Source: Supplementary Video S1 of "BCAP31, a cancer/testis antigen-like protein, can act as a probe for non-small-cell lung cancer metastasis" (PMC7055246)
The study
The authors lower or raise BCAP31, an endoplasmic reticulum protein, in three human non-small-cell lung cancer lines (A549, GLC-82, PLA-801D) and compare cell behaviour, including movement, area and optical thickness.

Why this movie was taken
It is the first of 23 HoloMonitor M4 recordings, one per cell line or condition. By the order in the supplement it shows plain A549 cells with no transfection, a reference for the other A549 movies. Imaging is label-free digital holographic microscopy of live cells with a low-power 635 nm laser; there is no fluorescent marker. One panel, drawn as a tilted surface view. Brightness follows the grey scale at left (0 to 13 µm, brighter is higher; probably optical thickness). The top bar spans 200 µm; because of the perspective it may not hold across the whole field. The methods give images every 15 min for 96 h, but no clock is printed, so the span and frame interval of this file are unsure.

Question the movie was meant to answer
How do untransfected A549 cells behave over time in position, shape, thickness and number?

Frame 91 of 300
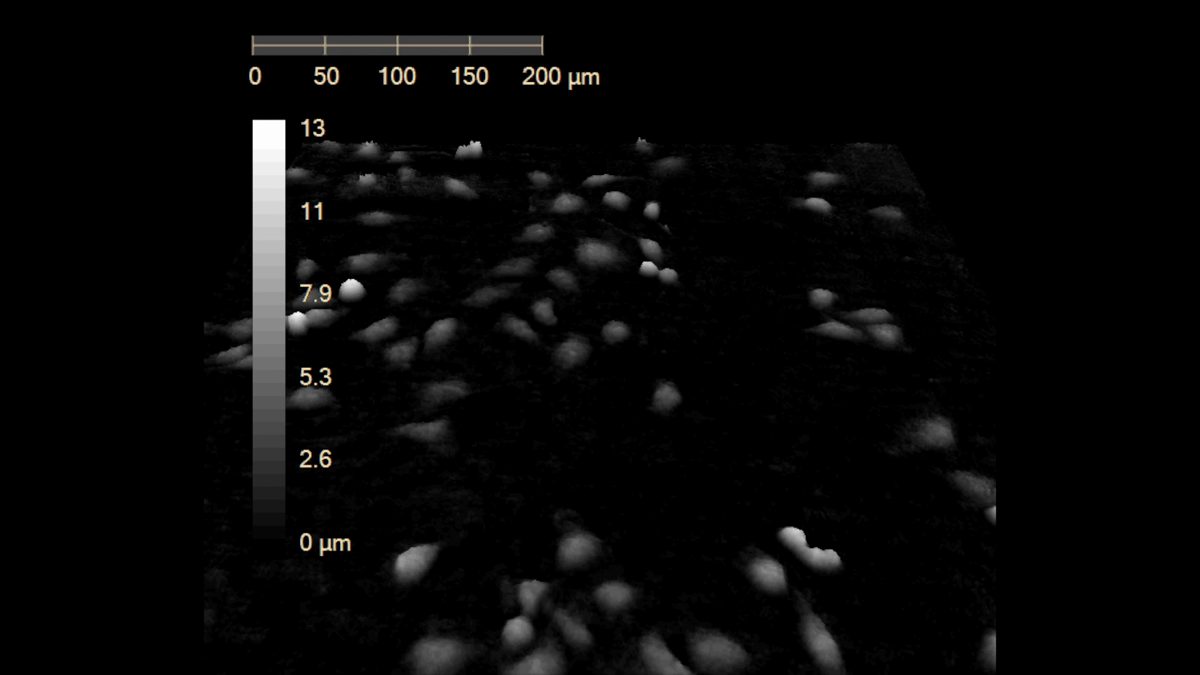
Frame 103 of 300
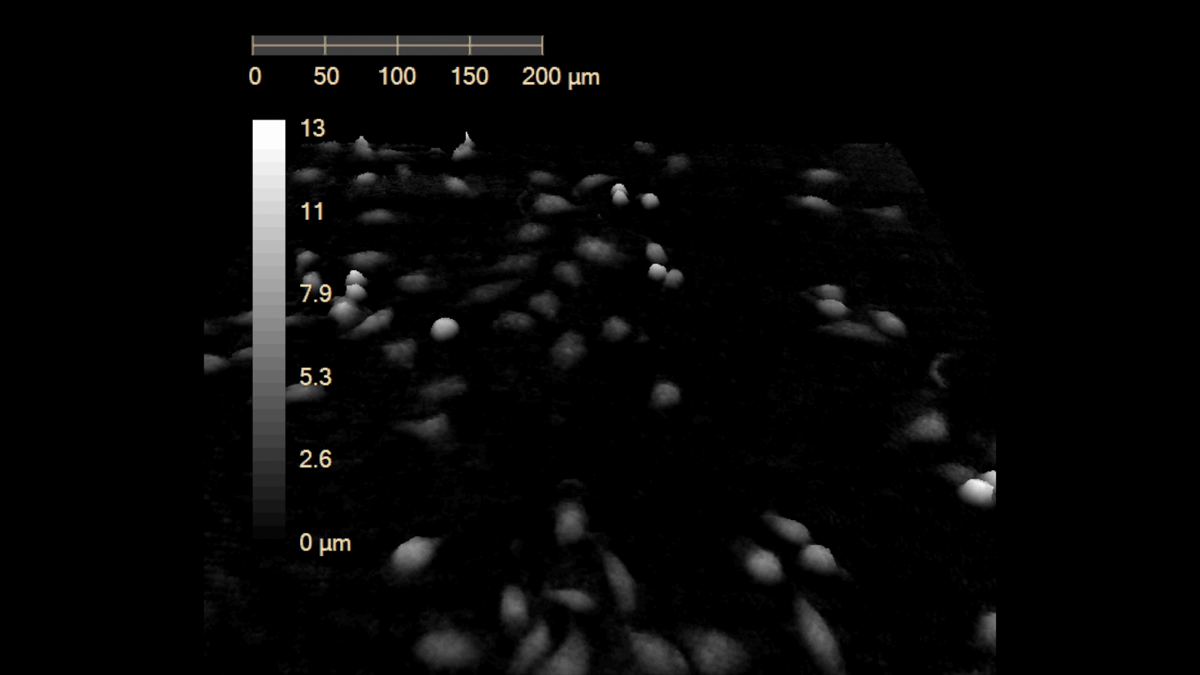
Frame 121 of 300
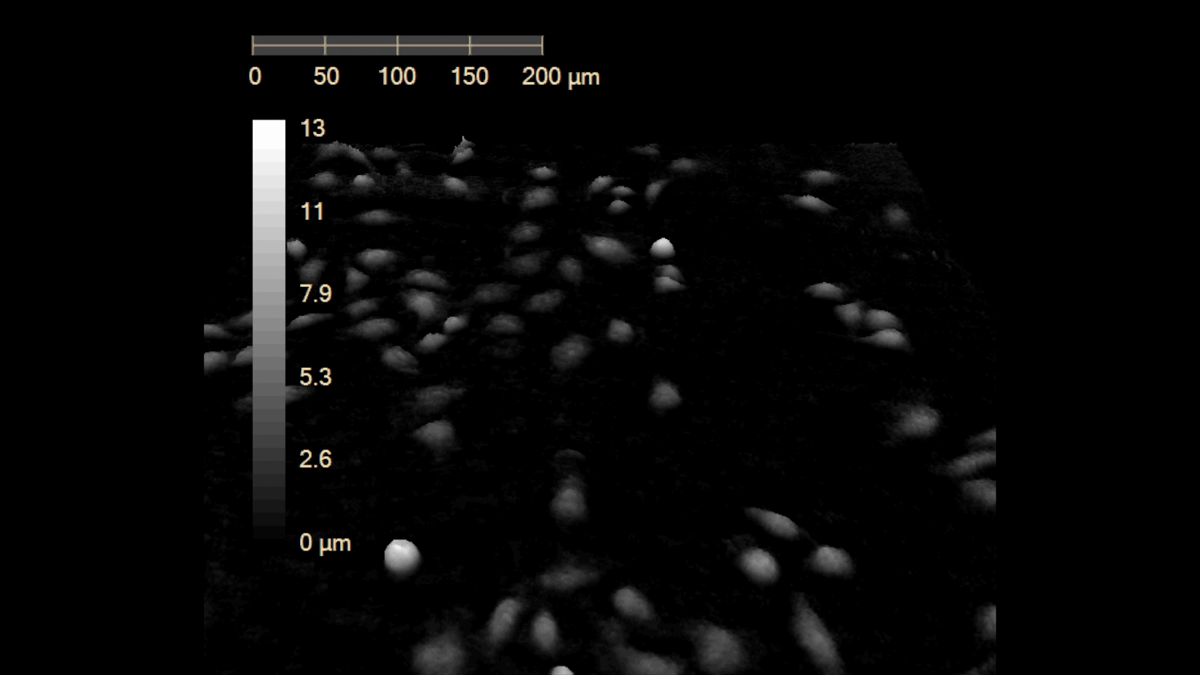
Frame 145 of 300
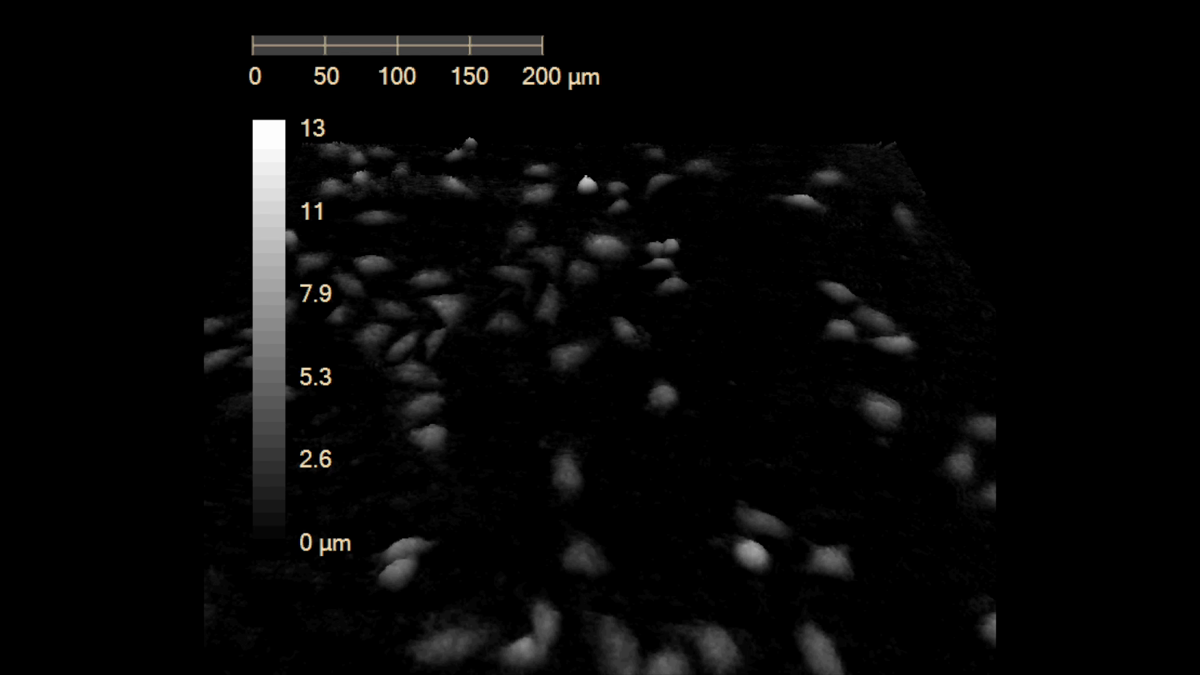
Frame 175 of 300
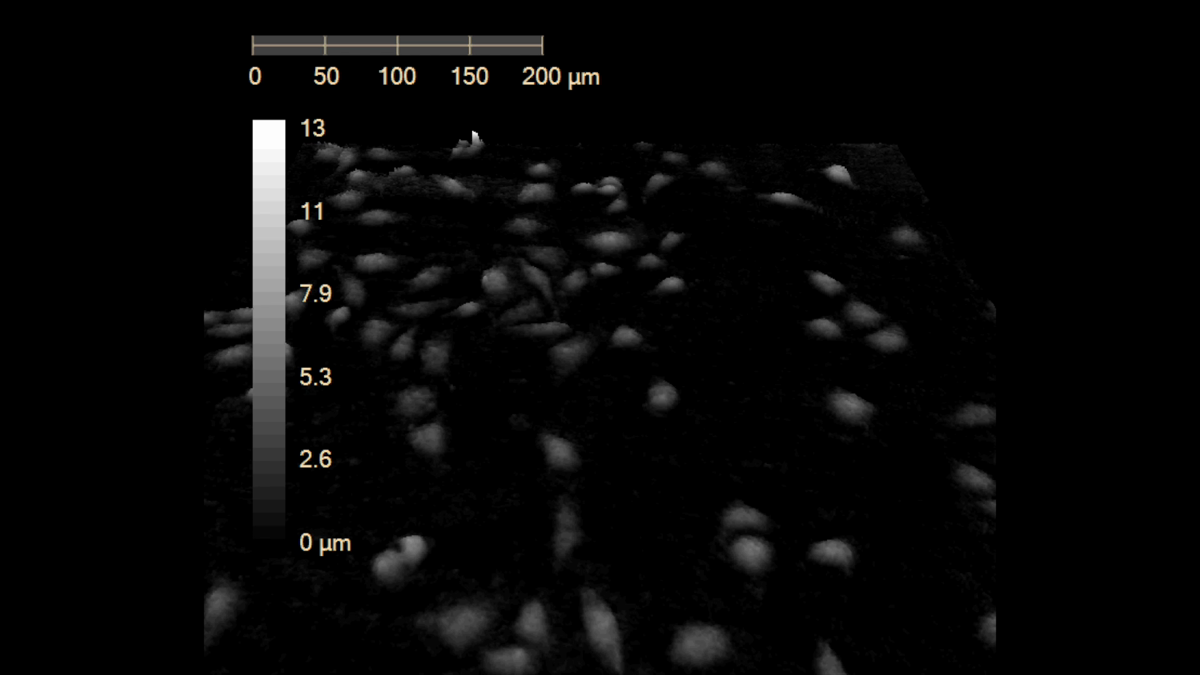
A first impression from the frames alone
A second cell retraces the first crawler's track over bare substrate, about 60 to 80 frames later. Seen: the second cell at frame 145 sits almost where the leader was at frame 85. At about 185 it is close to the leader's position of about 103-110, at 205 it matches the leader at 127, and at 227 it matches the leader at 145. The lag is therefore about 10 to 14 held images. The leader then turns toward the left group; the follower stops near that turn, touches or nearly touches the leader from about 236, and later points its taper at it. The notes recorded only that it moves the same way, perhaps independently. Known: some migrating cells follow matrix, membrane residue or diffusible cues left by others. Inference: the leader may have left a usable trail, or both cells may be following one substrate feature or being pushed out of the same foreground cluster. It is a single pair, so chance remains possible.

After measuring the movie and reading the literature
One lung cancer cell retraces another's path
In one film of ordinary A549 lung cancer cells, a single cell crawled along nearly the same line that a neighbour had taken about 12 images earlier, staying close behind it, and the film cannot tell whether it followed a trail, followed by touch or simply left the cluster the same way.

Only one pair of cells supports this finding, and the movie cannot test its cause. A549 cells here sit mostly in loose groups on open substrate. One cell leaves the near group behind a thin, arc-fronted lamella, crosses open ground and turns left toward another group. A second cell from the same group goes the same way. That part of the first reader's description holds.

The movie is 50 real images, each shown six times. I fitted the tilted view to a flat plane and tracked the cells. The leader is one unbroken track. The follower starts 15-22 um off the leader's line, joins it by frame 145, and from frame 127 to 253 stays within 6.1 um (mean 2.5) over 70 um, lagging 7 and later about 12-14 images. Depth scale hardly matters. Other tracks given the same start and roughly the same heading match this in under 1% of draws. That test was chosen after seeing the case, the path is nearly straight, and a slightly looser threshold gives 2.9%. The leader's sharp turn was not repeated.

The cause is open. The cells stay 44-54 um apart, centre to centre, while both move, and the dark strip between them is usually under 20 um, closing at frame 187 and again late. That favours following by touch. Yet the strip reopens at 199, and after frame 211 the follower moves 20.8 um while the leader moves 7.5 um. In the two windows after the leader turns, the follower heads closer to the old path than to the leader, which fits a trail; earlier windows do not agree, and plain persistence also fits. No residue is visible, but thin material would not be. A third cell reaches up the line and withdraws, and no other cell body enters it. A shared exit from the cluster also remains possible.

Five other movies gave no clear second case; one S3 hit was in a crowd. The detector is strict and misses looser following. The paper plots displacement, area, irregularity and thickness, not relative paths.

Cancer cells following a leader's trail are already shown with stained and perturbed trails in MCF10CA (PMC9091308), along exosome trails in HT1080 (PMC7190671), and footprints guide MDCK and Caco2 (PMC8257581). What remains is a single measured A549 example of a known kind.

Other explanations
1. Deposited trail or footprint, about 30%. For: the follower joins the line from up to 22 um off it, and in both windows after the turn its heading is closer to the path than to the leader. Against: earlier windows do not favour the path consistently (127-151: heading 19, path 39, leader 12; 151-175: 31, 18, 8); simple straight persistence also fits 199-223; no residue behind the pair (on-track 0.30 grey levels, flanks 0.09-0.59, 35 non-independent patches), though the display would miss thin material; a third cell points a process up the line at 187-211 and withdraws.
2. Shared exit, chance or one substrate feature, about 27%. For: one pair, same cluster, nearly straight route. Against: close matches are rare even with heading fixed (0.7% at 20 degrees); no other tracked cell body entered within 12 um of the corridor at least 5 images after the leader (0 cells), so there is no leader-free use of the line, but also no test of it.
3. Artefact (perspective, uncorrected drift, repeated images, identity swap), about 3%. Follower identity is clear from frame 97, ambiguous earlier; its automatic track broke near 175-181 and was continued by a local tracker.

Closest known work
PMC9091308 (opened in part), nearest: MCF10CA breast cancer cells; a follower moves along the leader's trajectory on a hyaluronan- and vesicle-rich trail, reduced by hyaluronidase. Same: cancer-cell leader and follower on one path in 2D. Differs: trail stained and perturbed, other cell type.
PMC7190671 (opened in part): HT1080 cells migrate toward and over exosome trails in 2D and 3D. Differs: labelled trail, other cell type.
PMC8257581 (opened in part): MDCK and Caco2 footprints guide or speed later movement on patterned and conditioned substrates. Differs: population test.
PMC10431708 (abstract only): fibroblast tracks steer cancer cells.
Left as new: one unlabelled A549 example with measured overlap and lag. Searches found no A549 case, but were limited, and the contact-following search returned nothing on point.

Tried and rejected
My first draft said that the follower stops when the leader stalls and that the gap is constant throughout: both were wrong and are corrected. Pair detector with rotated-track null: null 0-0.1 hits per rotation; strict, see a check. S3 hit inspected and not accepted: cells touch and pass in a crowd, partly behind the legend. First residue test had no usable patches; a second behind the follower found none. The leader's lamella gives 4.6-9.7 grey levels with the same display, so only residue of about that thickness is excluded. Heading test: mixed, few windows. Frame interval not established: 50 images at 15 min would be about 12 h, not 96 h.

